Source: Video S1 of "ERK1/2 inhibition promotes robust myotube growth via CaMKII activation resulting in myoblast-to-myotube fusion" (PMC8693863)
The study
The authors culture early-passage primary myoblasts (mononucleated muscle precursor cells) from mouse leg muscle and ask what ERK1/2 signalling does in their proliferation, differentiation and cell-to-cell fusion. They use SCH772984, a selective inhibitor of ERK1/2 ("ERKi", 1 µM in the study).

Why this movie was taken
It is a side-by-side live comparison of untreated and inhibitor-treated cells. Left panel: control, solvent (DMSO) in proliferation medium. Right panel: ERKi. The panels carry no treatment labels; the sides come from the caption. The cells are lineage-traced with tdTomato, shown in greyscale; a label in the frame reads "Cytoplasm". Nuclei and membranes are not marked separately. 10× objective, one frame every 5 min. Imaging began 30 min after treatment; the printed clock (hh:mm) runs from 00:00 to 23:55. Scale bar 100 µm. Brightness and contrast were adjusted linearly.

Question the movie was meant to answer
Over about a day, how do the number, shape, size and arrangement of the cells compare between the control and ERKi panels, and when do any differences appear?

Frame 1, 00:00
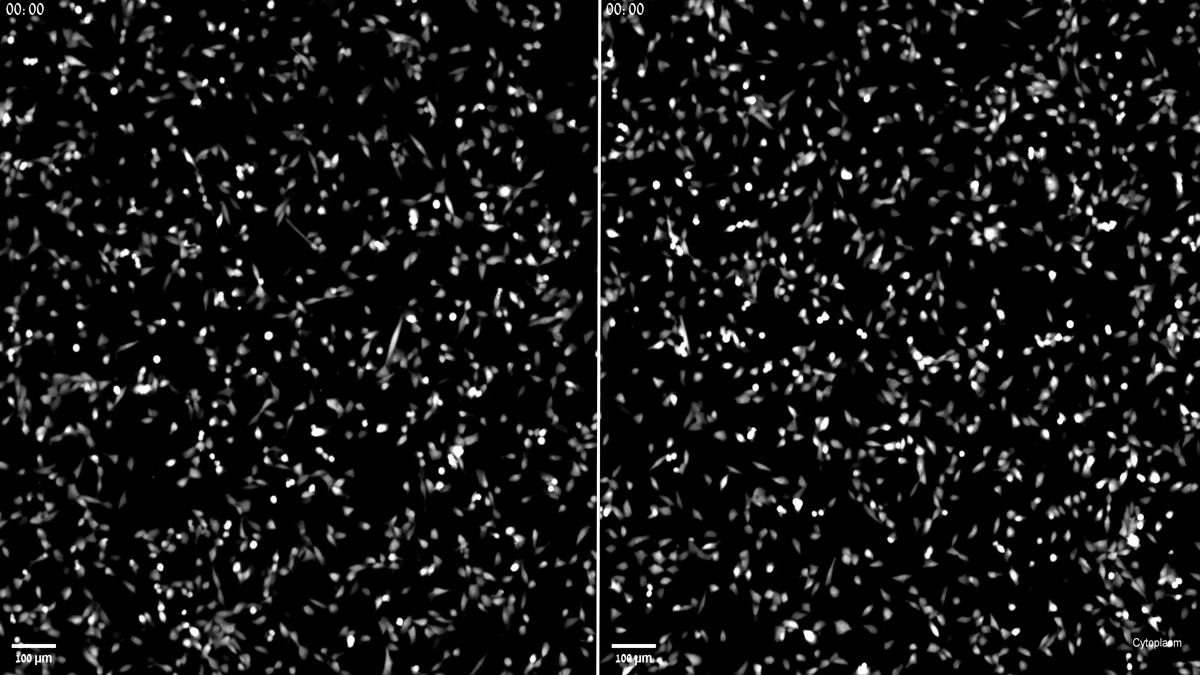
These are primary mouse myoblasts, the muscle precursors that either keep dividing or leave the cell cycle, differentiate, and fuse into multinucleated myotubes. In other work, growth factors in proliferation medium act through Ras, Raf and MEK to activate ERK1/2, which promotes cell-cycle entry and restrains differentiation. Cells that escape this restraint express myogenin, elongate, migrate, align and merge their membranes through the fusogens myomaker and myomerger. The experiment asks what happens when ERK1/2 is blocked while the growth medium stays rich, so mitogen withdrawal is not the trigger.

Thirty minutes into treatment, both populations still look like undifferentiated myoblasts: cytoplasmic tdTomato fills small, separate cells, mostly short spindles or ovals, scattered without common orientation at broadly similar density. Some are round and bright because their cytoplasm is thicker; the touching round pairs in the ERKi close-up may be recent divisions, though loosely attached cells would look alike. A few long cells, most noticeable among the controls, may be spontaneously differentiating or simply stretched. I see no large branched syncytia, but without a nuclear marker small fused cells cannot be excluded. ERK signalling has probably already fallen in the treated cells, but changes that depend on new gene expression should take hours.

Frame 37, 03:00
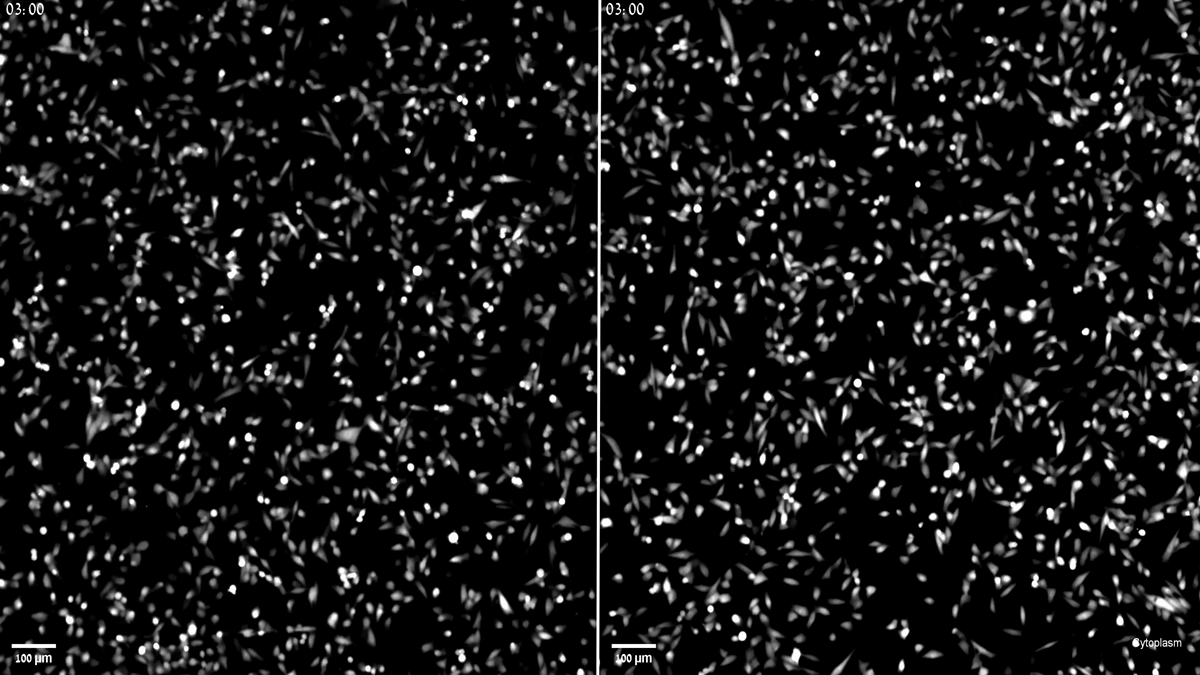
Both populations remain mostly single, motile myoblasts, but the ERKi cells already crawl more slowly: about 7 µm in five minutes, against roughly 11 µm for controls. They were slower from the first frames, while the controls sped up. In other cell types ERK drives migration through actin and myosin, and MEK inhibition slows it (PMC6635457), so lost ERK activity could act on crawling directly; a difference between the cultures before treatment is also possible. Neighbourhoods on both sides still reshuffle within half an hour, and clumps form and loosen, so these are passing contacts rather than fusion.

Shape also begins to diverge. By three hours, more ERKi cells are drawn out into spindles, some long, while most controls stay short and compact despite a few long or broadly spread cells. The shift is modest and gradual, and the treated cells share no common alignment yet. Early transcriptional changes may contribute, but tdTomato reports none.

Density remains broadly similar on both sides. That is expected even if ERKi is already blocking entry into S phase, because cells past that point can still divide, and three hours is short relative to a myoblast cycle.

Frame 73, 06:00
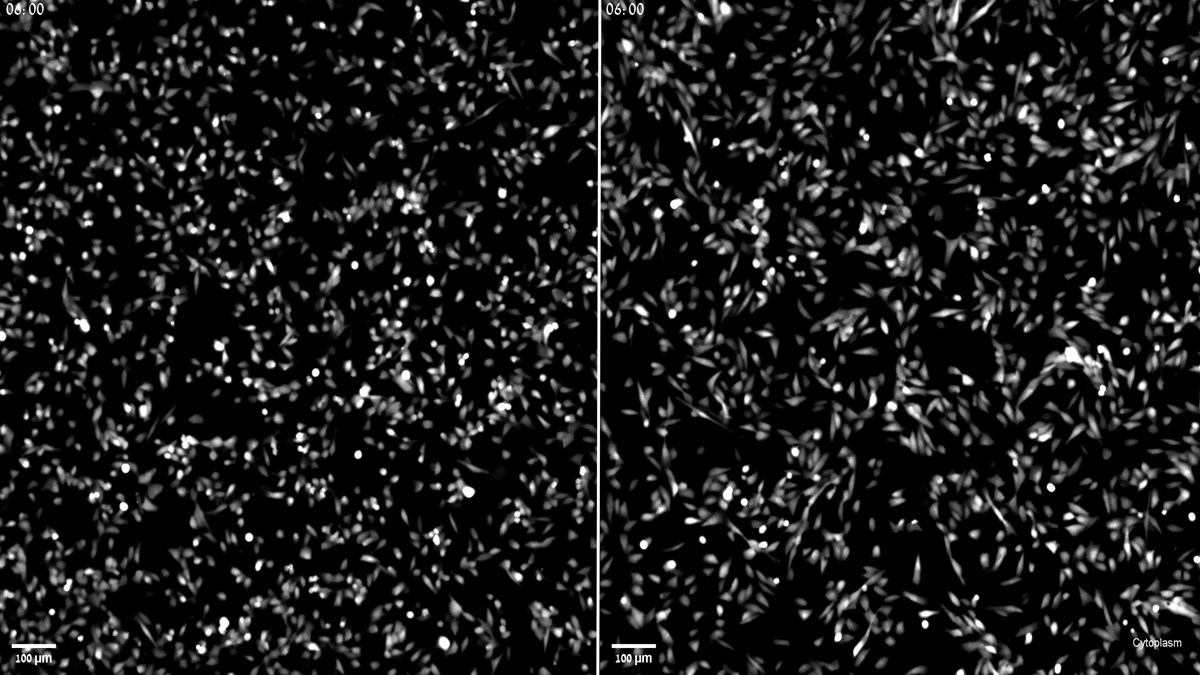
The ERKi myoblasts are now clearly diverging: they lengthen, slow down and begin to line up with the cells they touch, while the controls remain small, compact, fast and randomly oriented. The change builds gradually from about 03:30 to 04:00. By 06:00 a typical treated cell covers a little more area than a control, is more drawn out, and crawls about half as far in five minutes (some 5 µm against 10). Slower cells keep their neighbours longer, and stronger adhesion to the substrate or to each other could explain both. Some spindles lie side by side in small groups with emptier patches between them, but shared direction does not yet reach beyond immediate neighbours. In other work alignment precedes fusion, but tdTomato cannot show whether myogenin or the fusogens are on.

One bright treated cluster gathers from about 05:00 and by 06:00 is drawn into a curved band with a long tail. It could be an early syncytium or simply piled-up cells; without nuclei or membranes, I would not call it fusion.

Cell numbers still do not separate convincingly. Fewer treated cells look rounded than at 03:00, which fits firmer spreading, fewer mitoses, or both.

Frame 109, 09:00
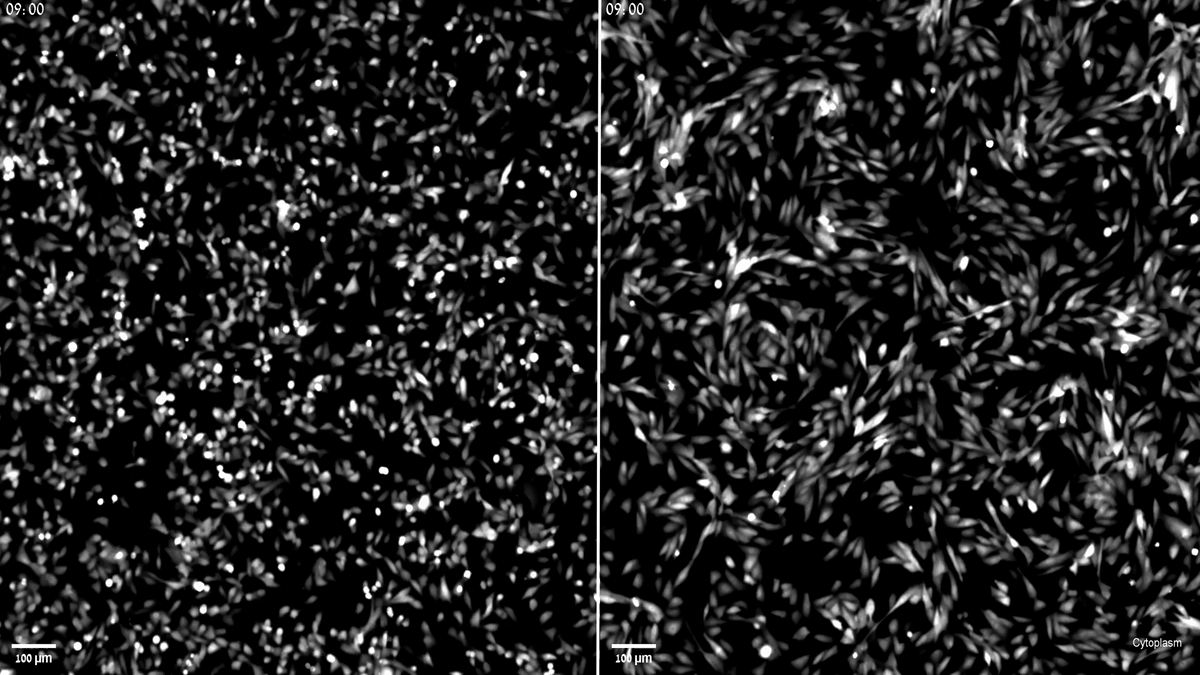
The ERKi myoblasts are shifting from individual elongation to collective order: neighbouring spindles now share an axis, forming curved streams and a loose whorl. Short streams extend and join from about 07:30, and the pattern is strongest at 09:00. Long cells that collide tend to turn parallel, so shape and crowding alone could spread alignment; stronger cadherin adhesion probably helps hold neighbours together. At 9.5 hours of treatment there has been time for new gene expression, and in other work myogenin rises before fusion, but this reporter cannot confirm it here.

Bright bundles appear within the streams, yet many still resolve into separate spindles, so I read them as packed or overlapping cells, with small fusions possible. The bright cluster at 06:00 opened into a fan of spindles, which favours piled-up cells over an early syncytium.

The controls stay small, motile and disordered, with many rounded cells and pairs, consistent with continued cycling. Numbers now begin to part: distinguishable cells have risen by roughly half since 00:00 in the controls but by about 30% under ERKi. Rounded cells are becoming scarcer under ERKi as well, so treated cells are probably dividing less, though firmer spreading also removes rounded shapes. Their greater coverage therefore reflects larger footprints, not greater numbers.

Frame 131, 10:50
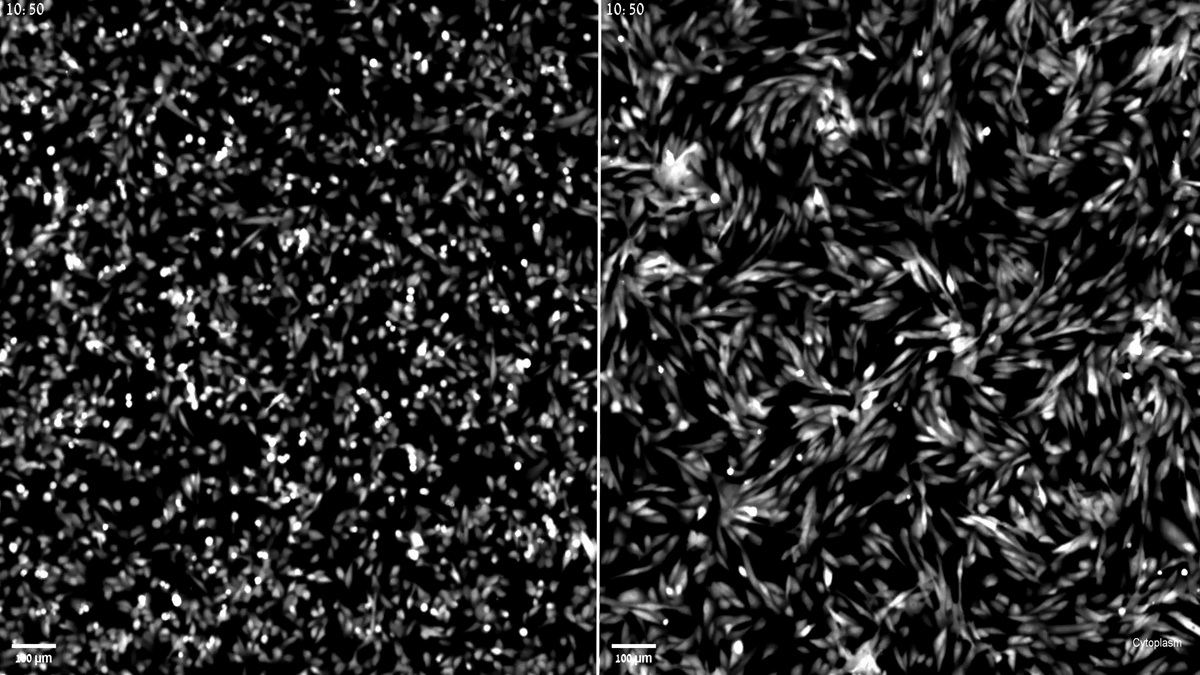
The ERKi myoblasts are consolidating their order: cells keep lengthening, and short streams link into broader bands of parallel spindles. Alignment is still being remodelled, since the loose whorl seen at 09:00 has dissolved into passing streams, while an arched stream already present then has tightened into a sharp curve. The cells now crawl mainly along their own long axes, at well under half the control pace. Close neighbours travel the same way about twice as often as in opposite directions, whereas control neighbours barely share a direction. The bands are therefore only partly collective, with many cells sliding past one another.

Streams also converge on a few dense, bright foci with spindles radiating outward. One, gathered by about 09:35, stays put through 10:50, and another forms around 10:00 where streams meet. Unlike the earlier cluster that fanned apart, these have lasted roughly an hour, and individual outlines blur at their centres. Such sustained contact would favour fusion, but stacked cells look the same in tdTomato.

The controls keep reshuffling as small, short cells with many rounded ones. One long control cell persists, perhaps differentiating spontaneously, but does not recruit aligned neighbours.

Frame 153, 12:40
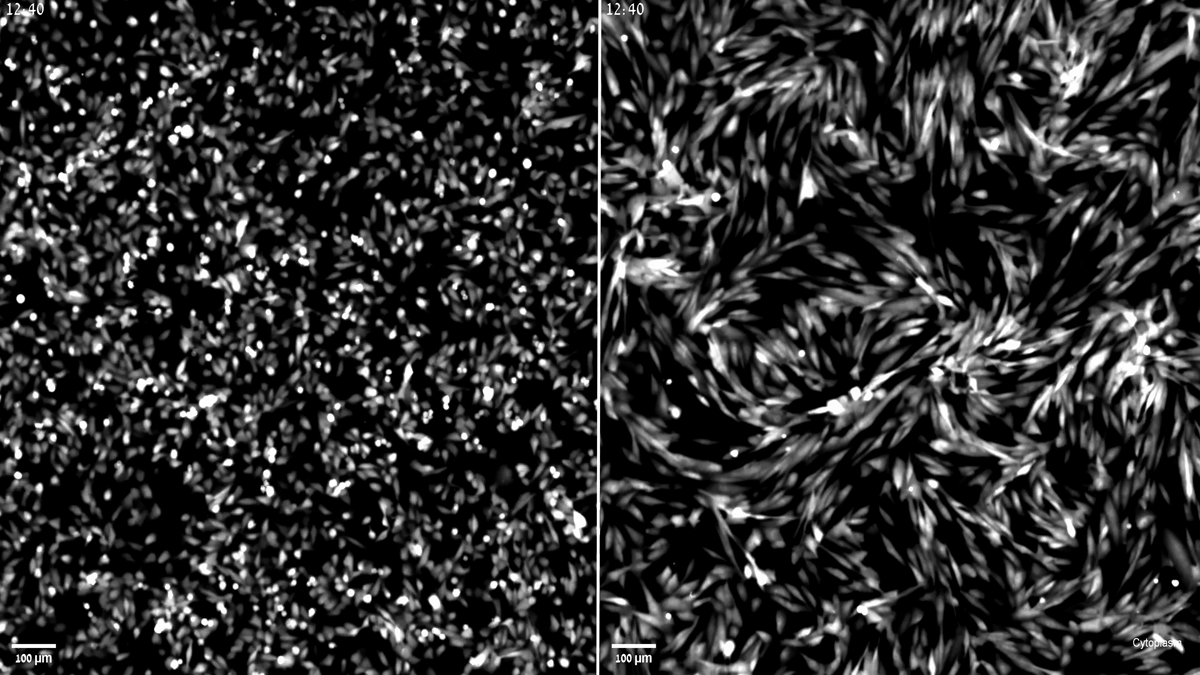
The ERKi myoblasts are joining their local streams into tissue-scale order: parallel spindles now run in continuous arcs several hundred micrometres long, many bending into a hub near the middle of the culture. Cells are probably crawling along their neighbours and pulling on them through adhesions. As the arcs tighten from about 11:45, bare patches widen beside them, which suggests that cells are being gathered rather than simply multiplying.

The dense foci remain fluid. One loosens into branches after about 12:05, the central one opens into separate radiating spindles, and a clump gathered by 11:45 is drawn out along its stream. This weakens my 10:50 suggestion that their persistence favoured fusion: these look mainly like temporary pile-ups where streams meet. Small fusions remain possible.

The controls stay compact, disordered and rich in rounded cells and pairs, consistent with continued cycling. A long control cell appears to shorten and brighten by 12:40, arguing against stable spontaneous differentiation.

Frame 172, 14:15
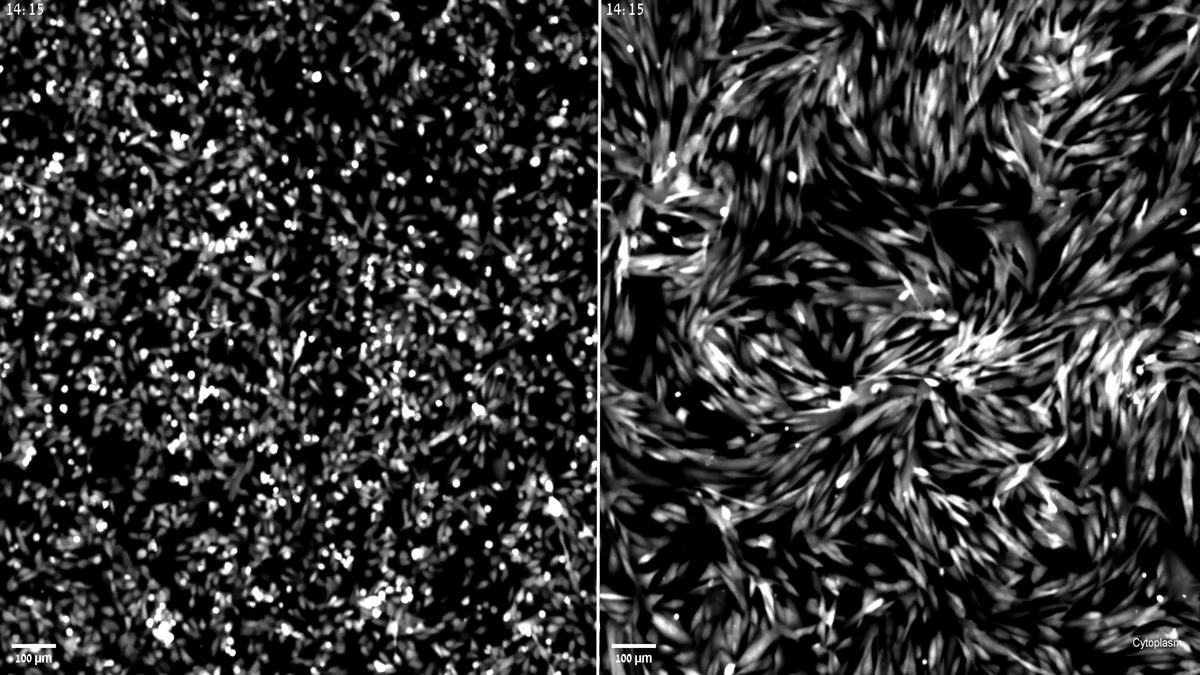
The ERKi myoblasts now hold their tissue-scale order: the main arcs and the central hub keep their places through the whole interval, whereas earlier whorls dissolved in under two hours. Cells still slide within the streams, so the pattern probably persists because each spindle is guided and confined by aligned neighbours. Streams thicken into a dense band through the hub, while the bare area beside it stays mostly open. Toward one edge, a clump opens by about 13:30 into strands bridging cell-free gaps, suggesting that adherent cells are pulling against one another.

From about 13:15, a smooth, paler body shows beneath the bright clump that had been drawn out along its stream beside the hub, and by 14:15 it extends along the stream. Similar pale bodies lie along the bare area's border, one of them a crescent. They could be early multinucleated cells, or single myoblasts spread flat; most of the population still resolves into separate spindles.

The controls remain short, mobile and unaligned, but now look more crowded, with abundant rounded cells. Continued division probably contributes, though migration into view could too.

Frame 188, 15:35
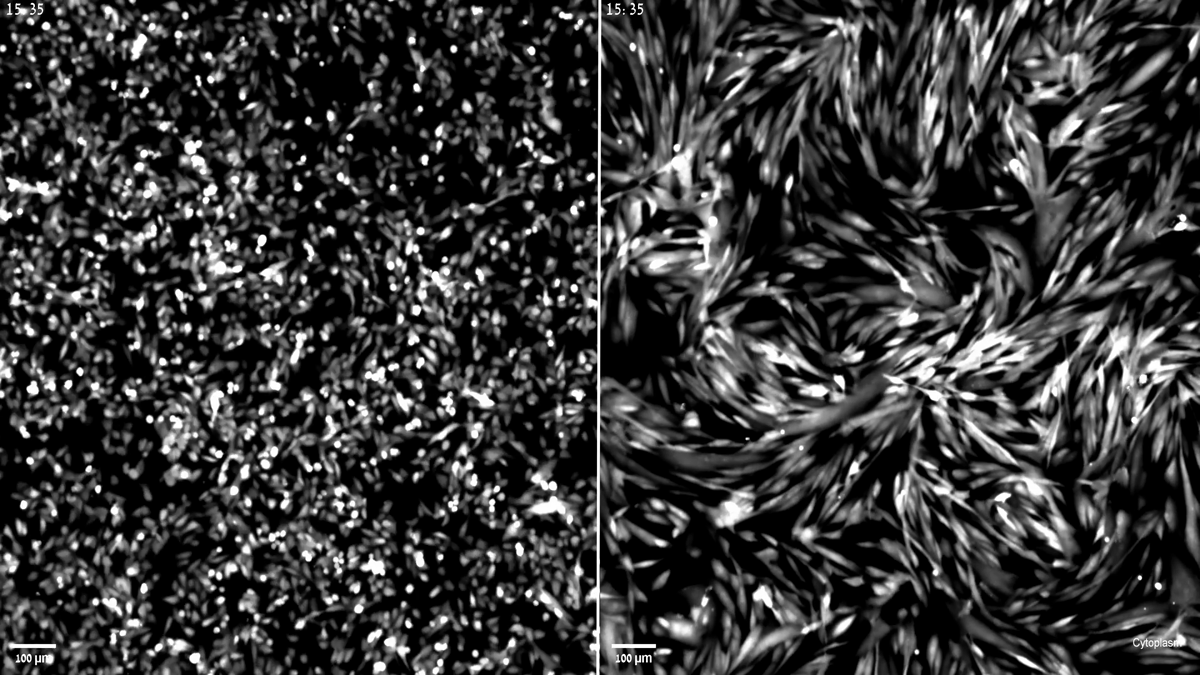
The ERKi myoblasts are probably now fusing into their first recognisable myotubes. The small pale body that lay beneath the bright, drawn-out clump beside the hub enlarges from about 14:55, and by 15:35 it is a broad, smooth, evenly pale, curved tube roughly 260 to 300 µm long, several spindle lengths, where separate cells had been packed. The clump therefore did not simply disperse: its site gave rise to the first tube, so crowding where streams meet may favour fusion. The pale bodies along the bare area's border have also become clearer and broader, one of them branching. Mixed cytoplasm would give this uniform tdTomato, so the 14:15 alternative of single flattened myoblasts now fits less well, although only nuclei or membrane marking could prove fusion.

At about 16 hours of treatment, this timing leaves room for fusogen expression, which I infer. These bodies lie along the aligned streams, so order probably supplies the prolonged side-by-side contact that fusion needs. Most treated cells remain separate spindles, so fusion is starting locally.

The controls remain crowded, compact and unaligned, with many rounded cells. One elongated cell stays in place, without building a tube.

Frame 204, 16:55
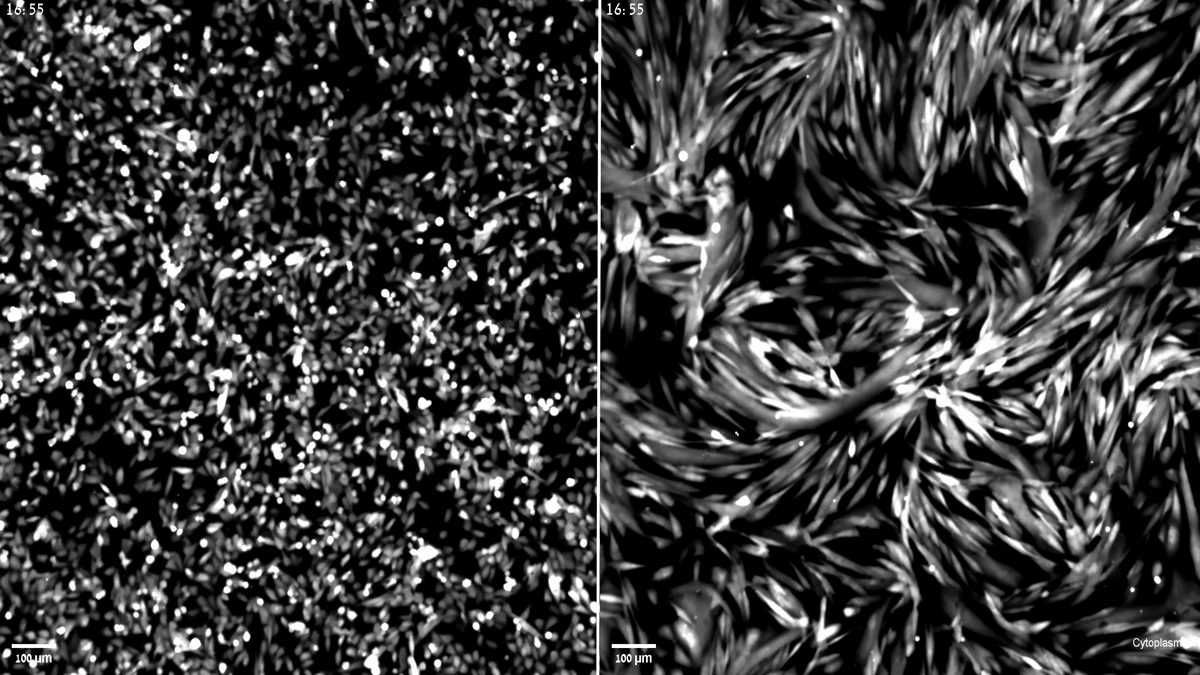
The first probable ERKi myotube is consolidating, and a few similar bodies are joining it. Beside the hub, the smooth, pale tube keeps its place for the whole 80 minutes. By 16:55 it is narrower and more sharply bordered, while spindles shift around it. The earlier pile-ups scattered or re-formed, so this persistence strengthens the fusion reading. The narrowing probably reflects cytoskeletal tension along a tube anchored at its ends. The branched body bordering the bare area also persists, and broad pale bodies become clearer near the culture's edges and within the lower whorl. Fusion therefore probably starts independently at several sites, although some bodies could still be flattened single cells.

Most treated cells remain separate, aligned spindles, a large reserve of potential fusion partners. The main arcs barely move, so change is now mostly local.

The controls stay short, motile and unaligned. Rounded cells and pairs remain abundant and some gaps fill, consistent with continued division, though migration would also fill them.

